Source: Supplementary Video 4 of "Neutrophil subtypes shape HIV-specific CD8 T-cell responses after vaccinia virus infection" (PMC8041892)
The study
The authors infect mice with NYVAC-C Δ3, an attenuated vaccinia vector carrying HIV antigens, and compare two neutrophil subtypes, Nα and Nβ, and their relation to CD8 T cells.

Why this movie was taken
It shows Nβ neutrophils together with CD8 T cells in the spleen of a living, anaesthetised C57BL/6J mouse, by two-photon intravital microscopy, 4 to 5 h after intraperitoneal infection; a companion movie shows Nα. GFP+ neutrophils (green) from the bone marrow of UBC-GFP mice were injected intravenously at infection; those with mean volume above 1500 µm³ were classed as Nβ. CD8 T cells (cyan) came from primed and boosted mice, were labelled with CellTrace Violet and injected 16 h before infection. Single panel, black background. Lines are cell tracks, apparently yellow for neutrophils and cyan for T cells, drawn in full from the first frame. Yellow ovals are the authors' annotations, not signal. Z stacks every 30 s; the printed clock runs 0 to 59 min. Scale bar 100 µm.

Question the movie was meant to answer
How do Nβ neutrophils and CD8 T cells move in the spleen, and do they come into contact, and if so for how long?

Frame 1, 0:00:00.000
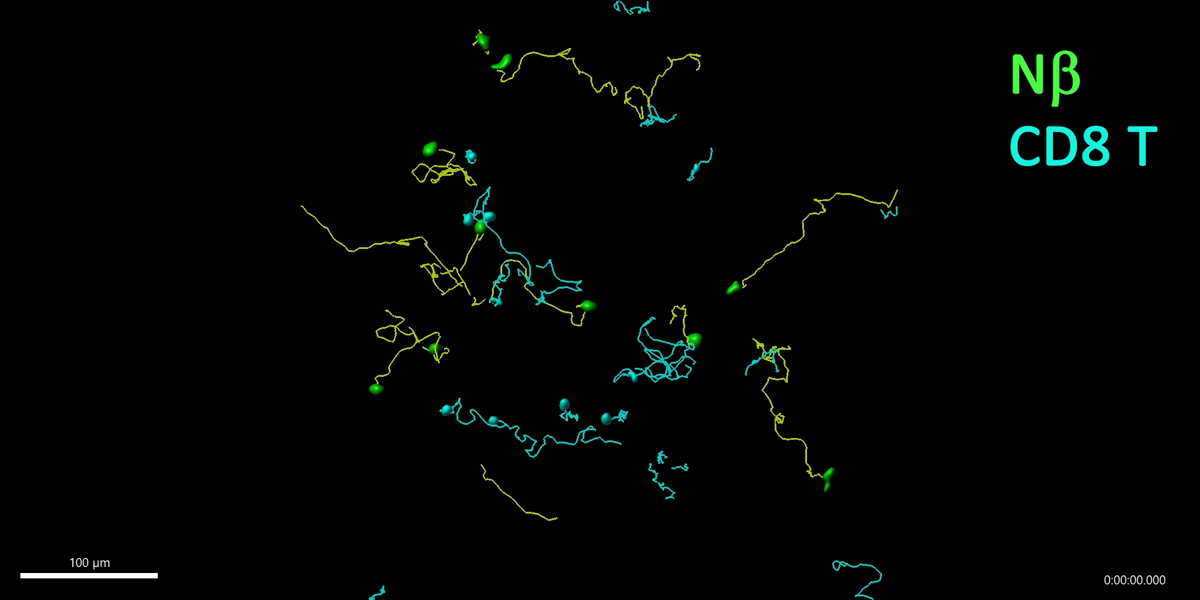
In the spleen, blood-borne neutrophils and recirculating T cells leave the blood and crawl through the same tissue, so innate cells responding to a virus can meet CD8 T cells directly. Both cell types normally move by amoeboid crawling, powered by actin and steered by chemokines and adhesion. A T cell typically slows or stops when it engages a partner carrying its antigen or holding it by adhesion. Only transferred T cells and the neutrophils classed as Nβ are drawn here. The companion Nα movie traces the same T cells along the same paths, so smaller Nα neutrophils share this field but are hidden; host stroma, vessels, dendritic cells and virus are unlabelled. The experiment asks whether large Nβ neutrophils, 4 to 5 h after NYVAC-C Δ3, make lasting contacts with antigen-experienced CD8 T cells or merely pass them.

At time zero, about ten Nβ cells are scattered among fewer than a dozen visible T cells. Several neutrophils are elongated, as expected of polarised, crawling cells, while others are compact. One Nβ cell already lies against a small cluster of CD8 T cells, a candidate contact, though overlap in depth could mimic it. Other Nβ cells have no T cell beside them.

The tracks show paths over the whole recording, not past movement. They indicate that some Nβ cells will travel 100 µm or more while others loop locally, and that many T cells will stay within small territories, probably searching or being retained there.

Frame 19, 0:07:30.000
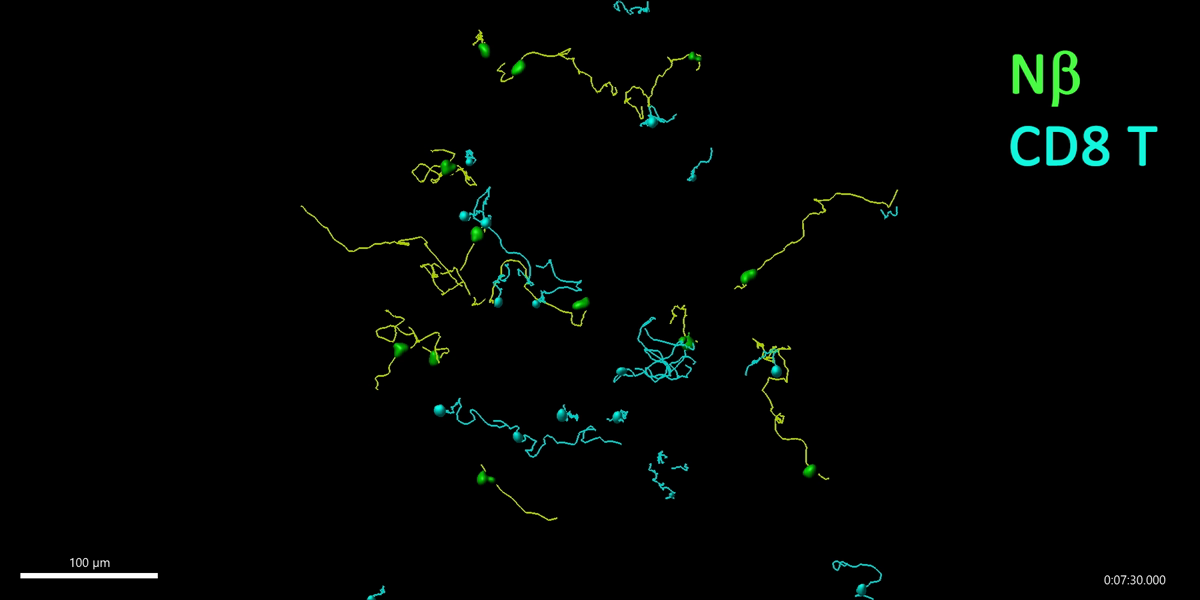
The Nβ cell beside the two CD8 T cells stays with them instead of passing by. It stretches and draws back slightly by about 2.5 min, comes back against one of them by 5 min, and is still next to the pair at 7:30. The T cells also barely move, so this fits tethering by adhesion or a shared stop cue from unseen stroma or dendritic cells; proximity alone cannot separate these.

A second Nβ cell crawls to within about a cell diameter of another nearly stationary T cell near 5 min, then turns away, so nearness does not by itself hold a neutrophil.

Other Nβ cells keep switching between elongated and rounded shapes, as actin-driven amoeboid crawling would produce. Most shift only 10–20 µm net, but one covers about 35 µm, mostly after 2.5 min. One T cell migrates about 20 µm while its neighbours stay confined. Additional Nβ and CD8 T cells appear, probably crawling in from other depths, although fresh entry from blood is possible.

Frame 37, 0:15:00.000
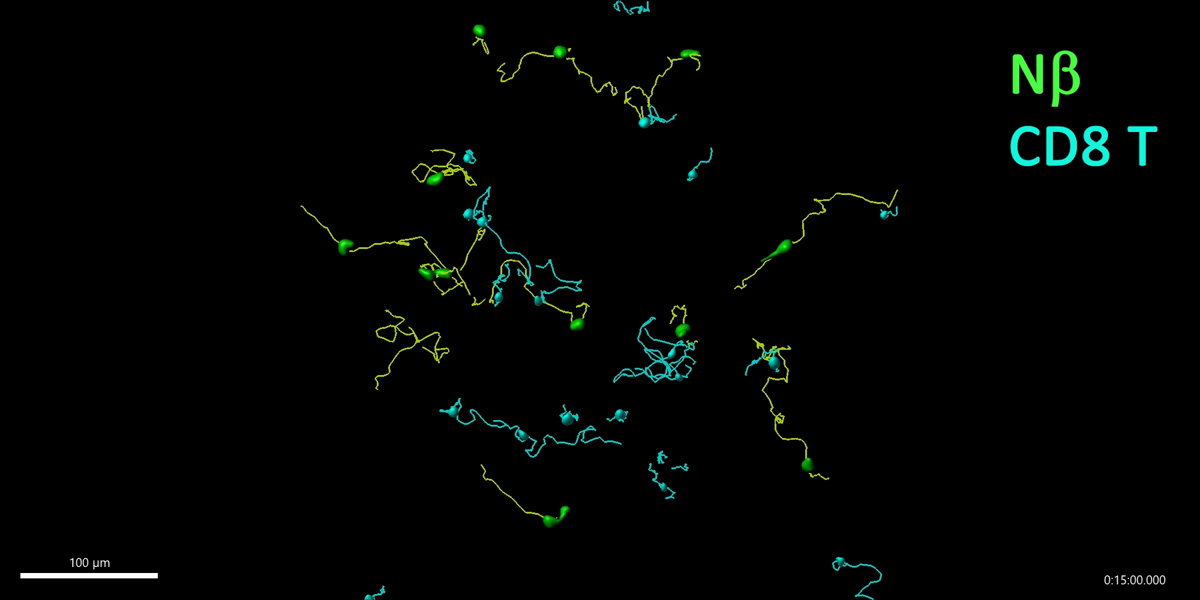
The long-held encounter ends: the Nβ cell beside the CD8 T-cell pair stays close until about 8:30, then crawls away at roughly 10 µm/min and by 11 min lies about 40 µm from the nearer T cell, centre to centre. Both T cells remain where they were. Their confinement therefore does not depend on this neutrophil, which weakens the earlier tethering idea and favours local retention, perhaps by stroma or dendritic cells. The proximity lasted at least 8 min but was reversible.

Several Nβ cells now move persistently. One advances about 60 µm, another appears after 7:30 and covers about 40 µm, and a third stretches out along its path, as expected of polarised, actin-driven crawling. Most T cells barely shift, so the neutrophils do most of the searching.

Two other Nβ cells converge around 10–11 min with no T cell beside them, suggesting neutrophils also meet each other. Both vanish at 11:30, in the same 30-s step as the neutrophil that had left the T-cell pair. Three cells lost at once points to detection or tracking rather than to each cell leaving the imaged depth or dying.

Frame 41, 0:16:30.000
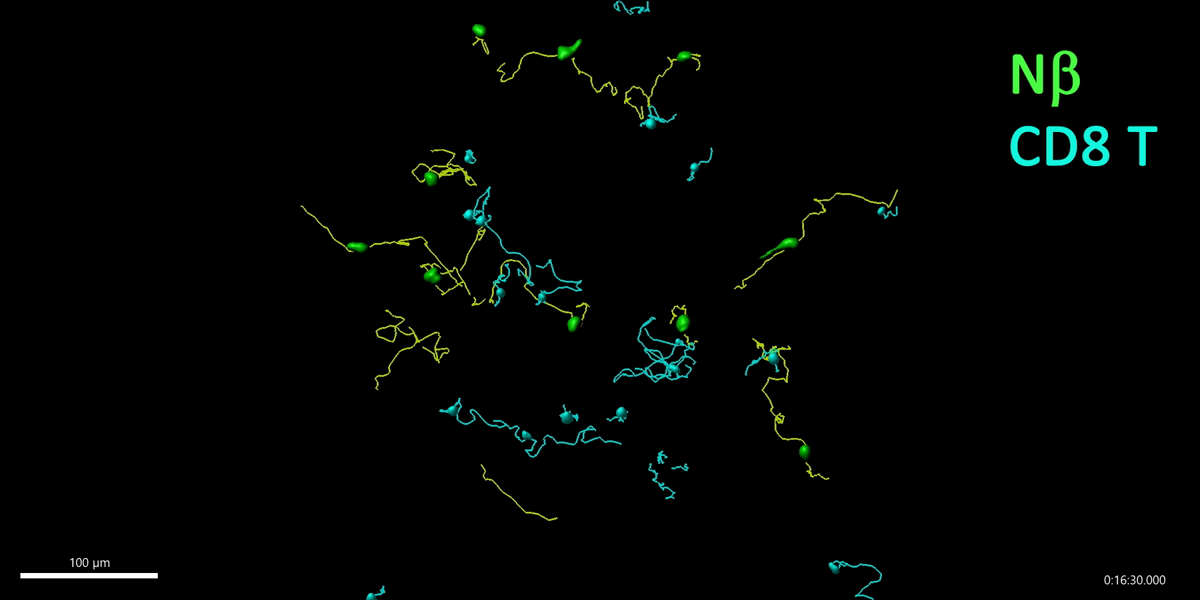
The Nβ cells are now mostly reshaping and probing rather than travelling far. One, compact at 15 min, bends, pushes out an arm by 16 min and then straightens along it, gaining roughly 9 µm. This looks like choosing a new front, probably by local actin growth, with the rear then pulled in by myosin. Another extends a protrusion from 15:30 but hardly moves its body, and a third stretches to about 25 µm with a thin trailing end, as a retracting uropod would produce. A two-lobed Nβ object pulls into one compact body, either one cell retracting or two cells overlapping in depth.

No Nβ cell begins a clear, sustained contact. The neutrophil that left the T-cell pair is no longer detected, and the pair stays put without any Nβ cell beside it, again consistent with local retention. One CD8 T cell elsewhere moves about 10 µm within its small territory, so confinement is not complete arrest.

The lowermost Nβ cell disappears at 15:30, where its track ends, probably by leaving the imaged depth or tracking criteria.

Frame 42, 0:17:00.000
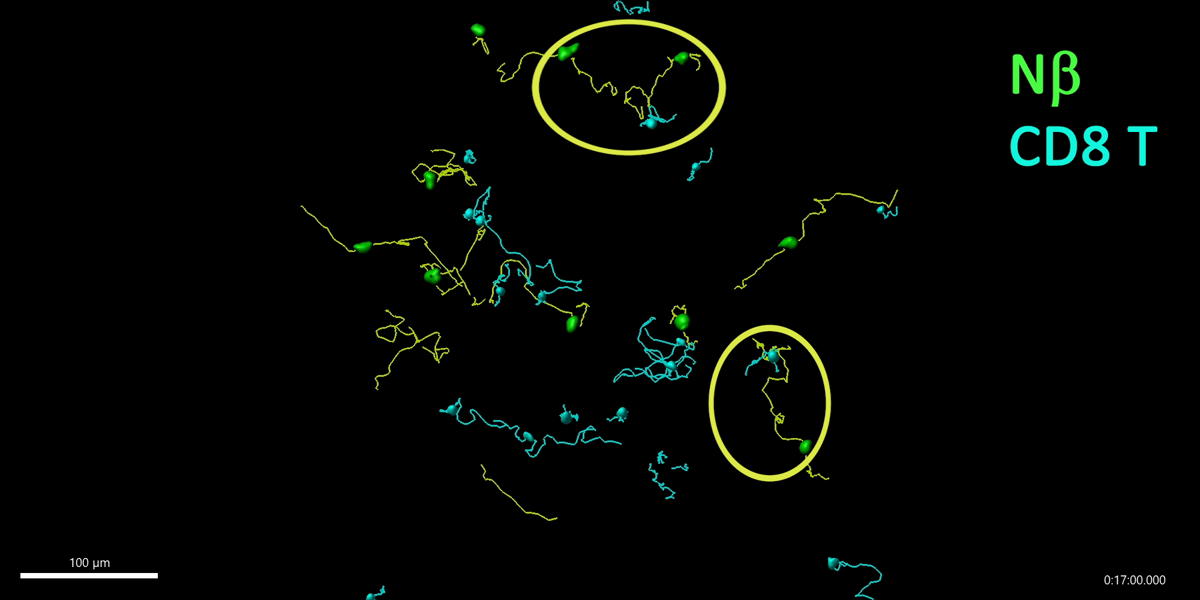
The two groups the authors now circle are not yet in contact: each CD8 T cell barely moves, while the nearest Nβ cell lies roughly 50 µm away in the upper group and 70 µm in the lower. Whole-recording tracks run from these neutrophils to the T cells' territories, so the ovals probably flag encounters to come. The lower Nβ cell moves about 4 µm along its track toward its T cell, too little to show attraction; random crawling or a shared chemokine cue would look the same.

The Nβ cell with a thin extension withdraws about 15 µm of it within 30 s, while its body stays put. This fits myosin-driven retraction of a uropod, as proposed earlier, but with no forward movement it could equally be an abandoned protrusion. The upper-left Nβ cell in the circled group also shortens its arm. Elsewhere, the neutrophils and T cells hold nearly the same positions.

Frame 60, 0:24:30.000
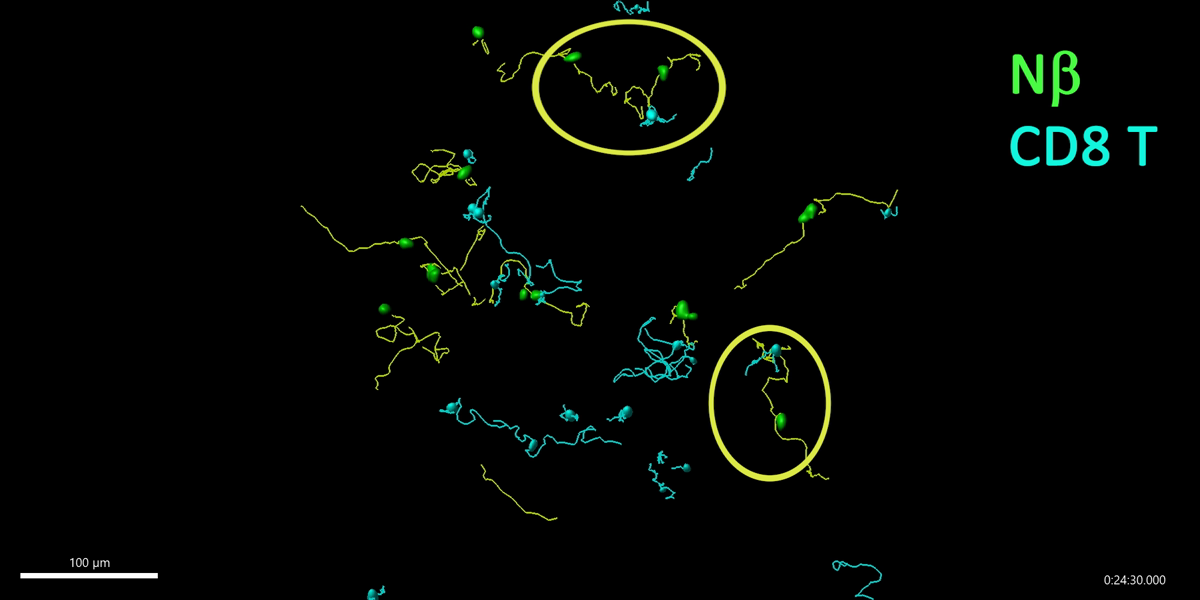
Nβ neutrophils now crawl up to CD8 T cells that stay put, so the neutrophils create the encounters. In the centre, one elongates, reaches a T cell by 22:00 and crosses to its far side by 23:00. By 24:30 it has drawn into two lobes joined by a narrow waist, its rear still beside the T cell. This could be squeezing through a tight gap or a rear held by adhesion; overlap in depth could also mimic contact. The apparent contact has lasted about 2.5 min without dislodging the T cell. Another Nβ cell travels about 25 µm and stays within roughly a cell diameter of a second T cell from 22:00.

In the lower circled group, the Nβ cell crawls about 25 µm by 20:30, then lingers some 50 µm from its T cell, stop-and-go motion rather than a direct approach. In the upper group, one Nβ cell closes to about 33 µm while the other mostly reshapes in place. Neither group has made contact yet.

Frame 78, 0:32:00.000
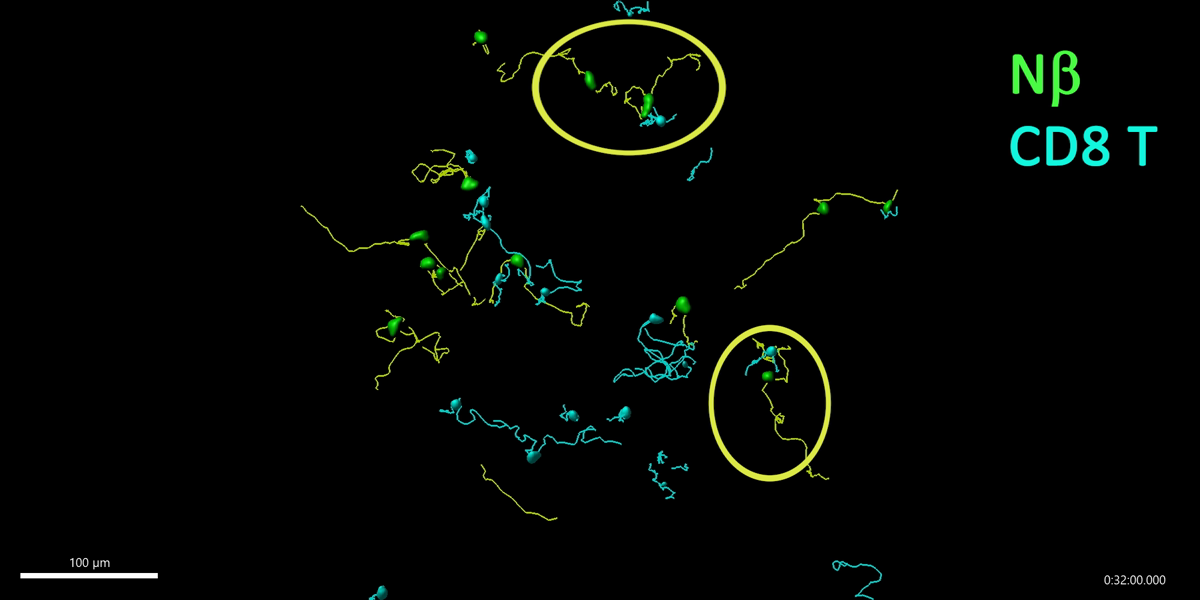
The Nβ cells in both circled groups now crawl up to T cells that barely move, so the neutrophils again close the gap. In the upper group, one moves mainly between 25:30 and 27:00, continues more slowly, and by 31:00–32:00 its stretched body lies within a few µm of the T cell, close but with a narrow gap still visible. In the lower group, the Nβ cell lingers until about 27:00, then advances to within 18 µm, centre to centre. These pauses and runs fit chemokine guidance, perhaps near a shared niche, but also random search.

The central encounter ends at about 26:30, after some 4 min. The two lobes draw together and the neutrophil moves on toward a second T cell while the first stays, fitting myosin-driven release of a lagging rear.

T cells are not all arrested: one elongates and migrates about 25 µm. Another stretches toward an Nβ cell that appears beside it at 29:30, but the T cell is lost from view at 30:00, so the neutrophil then crosses its former position with no visible partner. A stationary Nβ cell vanishes at 25:30 and returns by 27:00, so brief disappearances can be detection gaps. Another Nβ object swells by half at 31:00, just as an adjoining Nα cell drops out of the companion movie, and shrinks when that cell returns at 32:00. One Nβ object can therefore be two touching neutrophils.

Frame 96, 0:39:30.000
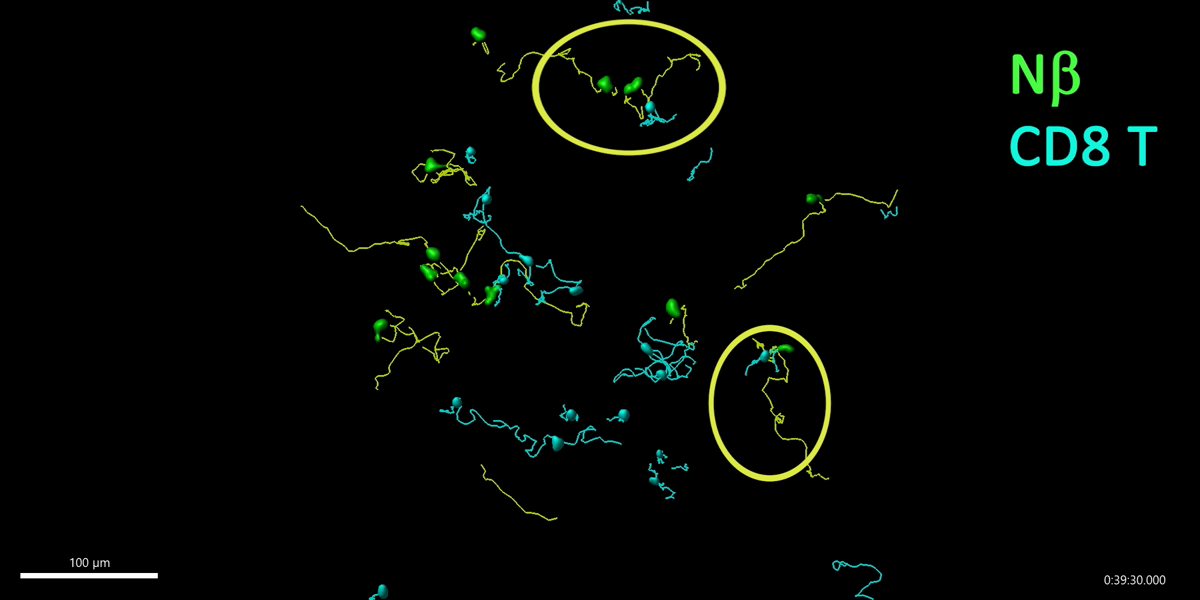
Meetings between Nβ cells and CD8 T cells form and dissolve within minutes, so these are repeated brief approaches and touches rather than stable conjugates. In the upper circled group, the stretched Nβ cell stays within a few µm of its T cell for about 5 min, nearly touching around 33–34 min, then pulls away between 35:30 and 38:00. The T cell shifts about 12 µm the same way, perhaps following the neutrophil or a shared cue. In the lower group, the Nβ cell skirts its T cell and comes within about 4 µm near 38:00, but a gap of some 6 µm separates them again at 39:30.

The central neutrophil makes the clearest contact: having left its first T cell, it reaches a second, overlaps it from about 34:30 to 38:00 as it crawls past, and then lingers beside it. Depth overlap could still mimic touching.

T cells are now more mobile: one crawls roughly 43 µm, at about 6 µm/min, and several others about 20 µm. The earlier view that neutrophils do most of the searching therefore needs softening.

Elsewhere, one Nβ cell migrates about 40 µm to a nearly stationary Nβ cell; only one object remains at 39:30, through merged detection or a lost track, not necessarily death.

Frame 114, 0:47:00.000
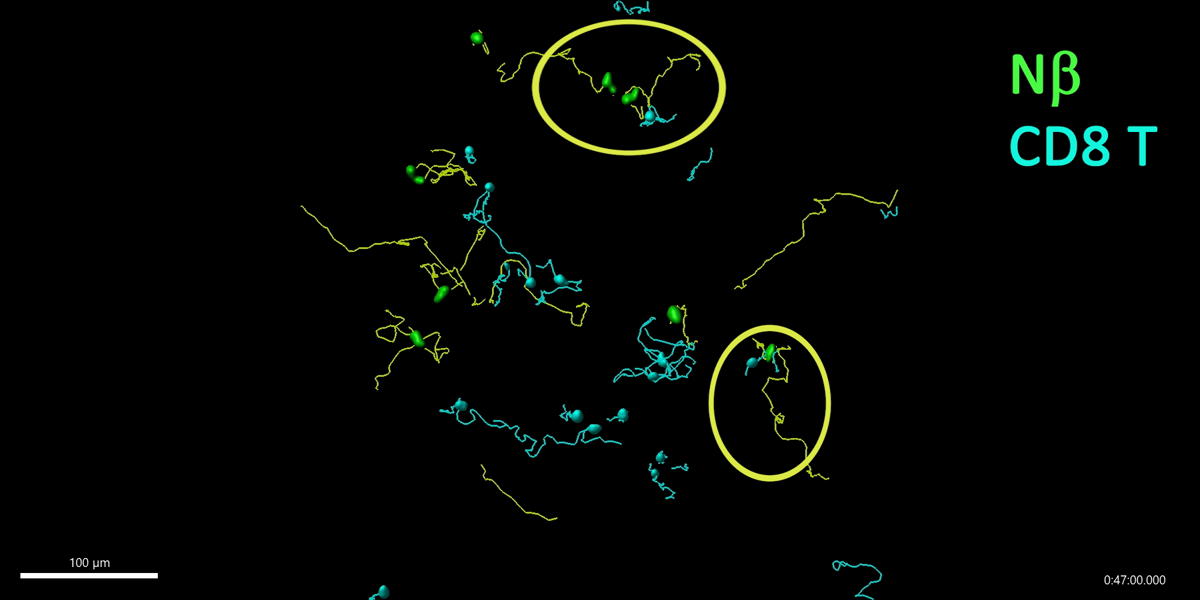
In the lower circled group the neutrophil keeps company with its T cell without clearly touching it. Their edges lie about 10–13 µm apart at 40–41 min, close to 2–4 µm near 43:00, open again to about 10 µm, and are roughly 5 µm apart by 47:00. The T cell shifts about 11 µm and the neutrophil 12 µm the same way, which fits following or a shared cue better than firm adhesion.

In the upper group, the departing Nβ cell lingers about 20 µm from its T cell and nearly meets the other neutrophil at 42:00. Both vanish together from 42:30 to 43:30 and return at 44:00 almost in place, a detection gap.

The central Nβ cell stays within about 8 µm of its second T cell until 42:00, then is lost. Two neighbouring Nβ cells that lie side by side drop out together at 45:30 and both return at 46:00. The T cells around them do not shift, and no smaller neutrophil replaces them in the companion movie. Paired loss and return suggests that touching neutrophils are sometimes joined and rejected by detection, not that they die or that the tissue moves.

One CD8 T cell crawls about 29 µm at a steady 4 µm/min with no Nβ cell nearby, so its motility needs no Nβ partner. It draws up about 11 µm, centre to centre, from a nearly stationary Nα cell by 46:00, seen only in the companion movie.

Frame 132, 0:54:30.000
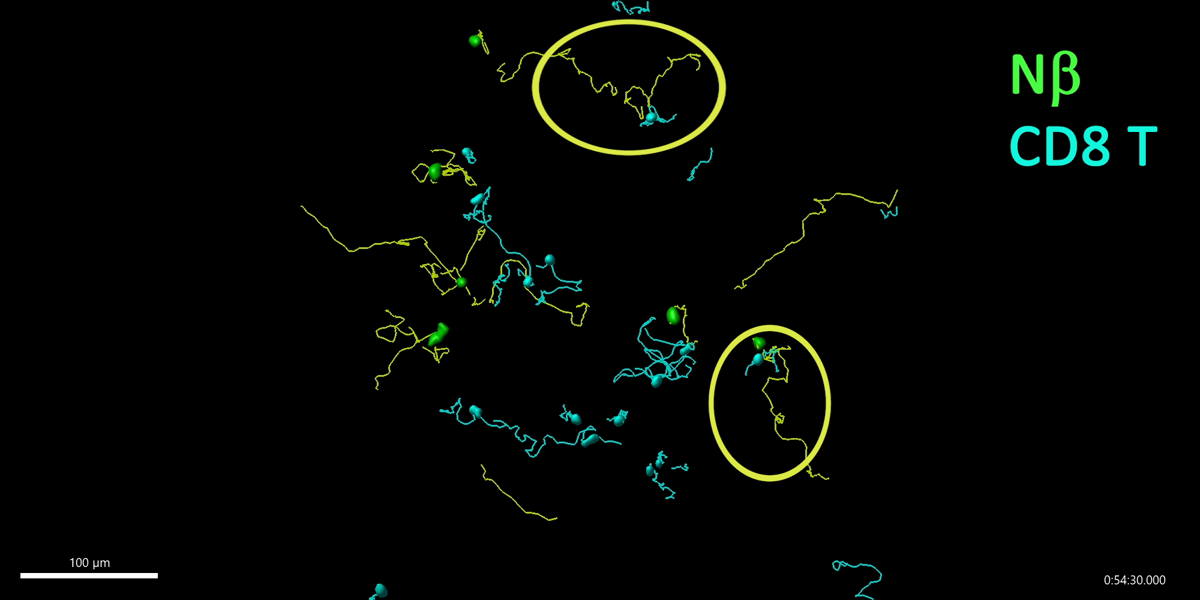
The lower circled pair now makes its closest contact: the Nβ cell touches or overlaps its T cell from about 47:30 to 48:30 and again from about 50:30 to 51:30, with a gap of about 5 µm between. It then passes from one side to the other by 52:00 and stands a few µm off. The two have kept company for about 16 min, but touching fills only a few of them. Such on-and-off contact, with the neutrophil moving around the T cell, suits loose adhesion or a shared local cue better than a rigid conjugate. Depth overlap could still mimic contact.

In the upper group, the two Nβ cells sit side by side, about 20–25 µm from a nearly still T cell, whenever they are detected. This may be neutrophil–neutrophil attraction. They disappear together at 48:30, 50:00, 51:00 and 54:30, returning almost in place after each of the first three, so detection loss is likely.

Other Nβ cells stretch and drift about 15 µm without reaching T cells. One flickers out and back from 50:00, before two objects appear in its territory by 53:00, so cell identity is uncertain there. Another abruptly doubles in apparent size at 52:00 by gaining a second lobe, probably two cells joined as one object. Several T cells move 10–15 µm with no Nβ cell touching them, while others keep milling within a small cluster, supporting local retention without arrest.

